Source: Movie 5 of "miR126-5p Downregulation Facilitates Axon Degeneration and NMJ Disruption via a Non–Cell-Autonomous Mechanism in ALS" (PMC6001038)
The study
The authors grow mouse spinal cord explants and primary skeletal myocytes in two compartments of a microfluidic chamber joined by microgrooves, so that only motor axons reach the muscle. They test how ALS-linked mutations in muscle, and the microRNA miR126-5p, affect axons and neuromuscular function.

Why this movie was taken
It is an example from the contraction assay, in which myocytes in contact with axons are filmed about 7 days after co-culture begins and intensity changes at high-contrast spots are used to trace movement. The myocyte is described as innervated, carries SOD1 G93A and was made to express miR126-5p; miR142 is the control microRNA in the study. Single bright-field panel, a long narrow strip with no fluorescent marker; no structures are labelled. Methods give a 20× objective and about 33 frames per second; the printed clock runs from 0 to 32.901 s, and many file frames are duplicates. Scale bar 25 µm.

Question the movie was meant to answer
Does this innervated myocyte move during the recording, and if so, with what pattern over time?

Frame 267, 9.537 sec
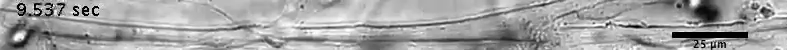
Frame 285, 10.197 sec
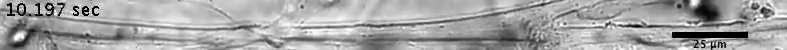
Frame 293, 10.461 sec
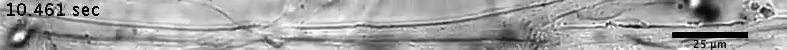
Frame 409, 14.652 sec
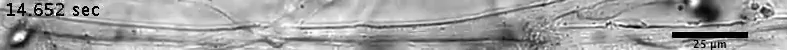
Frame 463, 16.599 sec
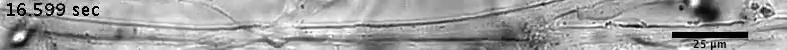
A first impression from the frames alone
Granular patch makes a slow, lasting rearrangement while the twitches beside it stay fully reversible. Compared only between twitches, the patch creeps nearly 1 µm toward the crossing processes and toward the lower border. Its granule pattern changes and it then stays near its new place, while a nearby speck and the borders keep their rest positions. The creep spans the longest twitch train (about 11.4–12.9 s) but stops by about 17–18 s although bursting continues, so twitches alone do not seem to push it. Inference: a local slow contraction or calcium-dependent tension, perinuclear organelles or a nucleus being repositioned, a partial detachment that slips and re-anchors, or a separate motile cell or debris lying on the myotube. The background does not explain it.

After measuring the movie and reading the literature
Granular patch slides slightly beside a twitching myotube
In one filmed muscle cell, a granular patch about 14 µm wide shifted by about 0.7-0.9 µm over roughly nine seconds and mostly stayed there, while the twitching cell around it returned to the same rest position after every burst.

At one end of the filmed myotube span is a roughly round patch of coarse granules about 14 µm wide. Comparing only frames between twitches, the patch kept its place for about 7 s, began to move at about 8 s, and had stopped by 17-18 s, about 0.75 µm lower and 0.4 µm nearer the crossing processes. Optical flow agrees in direction but gives less, 0.66 µm, with 1-2.5 degrees of turning. In the stricter test, 3 of 3 trackable features inside the patch moved and 0 of 28 outside did. Borders returned to within about 0.05 µm at rest, although the upper border moved 0.27-0.37 µm in each twitch. The observation is real, in one patch of one cell. It is only partly lasting: about 0.2 µm of the downward shift was recovered.

The cause is untested. I first took movement in quiet intervals as evidence that twitches were not needed. That failed its control: equal within-rest drift occurs later, when the patch makes no net progress. Downward steps came in 8 of 11 burst-rest cycles during the creep, so twitches may have helped. A plain ratchet still fits poorly, because 6 cycles before and 15 cycles after gave no advance. A single slip that re-anchored would fit. Slow contraction of the myotube does not fit the still borders. A nucleus inside the cell fits the size and rotation, and nuclei do move and turn in cultured muscle, but 5 µm/min is about twenty times the median reported speed.

My leading reading, at less than even odds, is a granular cell or fragment resting on the myotube that slipped or crept and settled. It twitches less than the muscle, and a separate round dot also moved, in the opposite direction along the strip, from about the same time. A broad shadow crossed into the field at about 10 s. Against it, no outline separates the patch from the cell and the patch follows the twitches.

The other contraction movie shows no such event (0 of 6 patches), but its cell is different and not bursting. The source passages and figures I looked at deal with bursting and do not mention the shift; neither do the parent paper's passages. It is a small event, probably ordinary. Its practical meaning is that a spot placed on this patch could add a slow baseline change to an intensity trace (inference). Membrane and nuclear labels with z-stacks would identify the patch; a myosin block would test whether twitches are needed.

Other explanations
1. Slip or partial detachment helped by twitching (about 22%, may combine with the best explanation). For: 8 of 11 burst-rest cycles in frames 211-500 stepped downward and 2 of 11 upward (net +0.71 µm), and creep within rests is not above null. Against: a simple ratchet predicts continued motion, but 6 cycles before (+0.06 µm; 49 twitch frames) and 15 after (-0.16 µm; 96 twitch frames) gave no advance, against 77 twitch frames during the creep. A slip that re-anchors remains possible. 2. A nucleus with its organelles moved or rotated inside the myotube (about 18%). For: size, near-rigid shift with 1-2.5 degrees of rotation; such movements are known. Against: about 5 µm/min is roughly 20 times the median myonuclear speed of 0.21-0.27 µm/min, although those images were 15-20 min apart and could miss short steps; no nucleus is identified. 3. Medium flow or settling debris (about 8%). For: a broad shadow darkened cell and background by up to 14 grey levels at about frames 275-295, and the dot moved. Against: creep began earlier; the dot moved the opposite way in x. 4. Local slow contraction of the myotube (about 5%). Against: 0 of 28 outside features and no border shifted. 5. Drift, focus or compression (about 2%). For: slight loss of fine detail. Against: fixed landmarks, agreement in direction between methods, an early-early null of 0.03 µm.

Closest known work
Nearest: PMC3859928 (review, passages opened): nuclei in cultured muscle move and rotate. Same if the patch is a nucleus; differs because here nothing is labelled and the step takes seconds. PMC13518885 (passages opened): myonuclear speed 0.21-0.27 µm/min in primary myofibres; labelled and about 20 times slower. PMC4359927 (passages opened): parent assay paper; same chamber and intensity method, TTX-sensitive bursts and weak twitches; no slow displacement in the passages read. PMC6001038 (passages opened): same movie, bursting only. PMC5640514 (passages opened): nuclear positioning; nothing on this event. PMC4178183 (abstract only): mitochondria in adult fibres show little motility over hours. Left as new: only a single descriptive event, an unidentified patch shifting under 1 µm beside a bursting myotube.

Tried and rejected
Whole-field drift: 0 of 28 outside features moved. Border movement: within about 0.05 µm. Creep in quiet intervals as evidence against twitching: failed its null and withdrawn; one of 11 rests (frames 399-417, +0.117 µm) was high but was picked afterwards. Chained feature tracker: too noisy outside the patch (42 of 163), replaced. Compression refresh: the apparent step at frame 361 follows a train with almost no rest frames, and the largest frame changes are not clustered there. Brightness step at about frame 285: a broad shadow over cell and background, not tonic thickening. Dot's vertical track: flat, pinned near the image edge in frames 165-300, not used there. Optical flow left of the patch (-0.38 µm) disagrees with the stable speck there, in a nearly featureless, shaded area. A thresholded changed area was discarded because of shading.

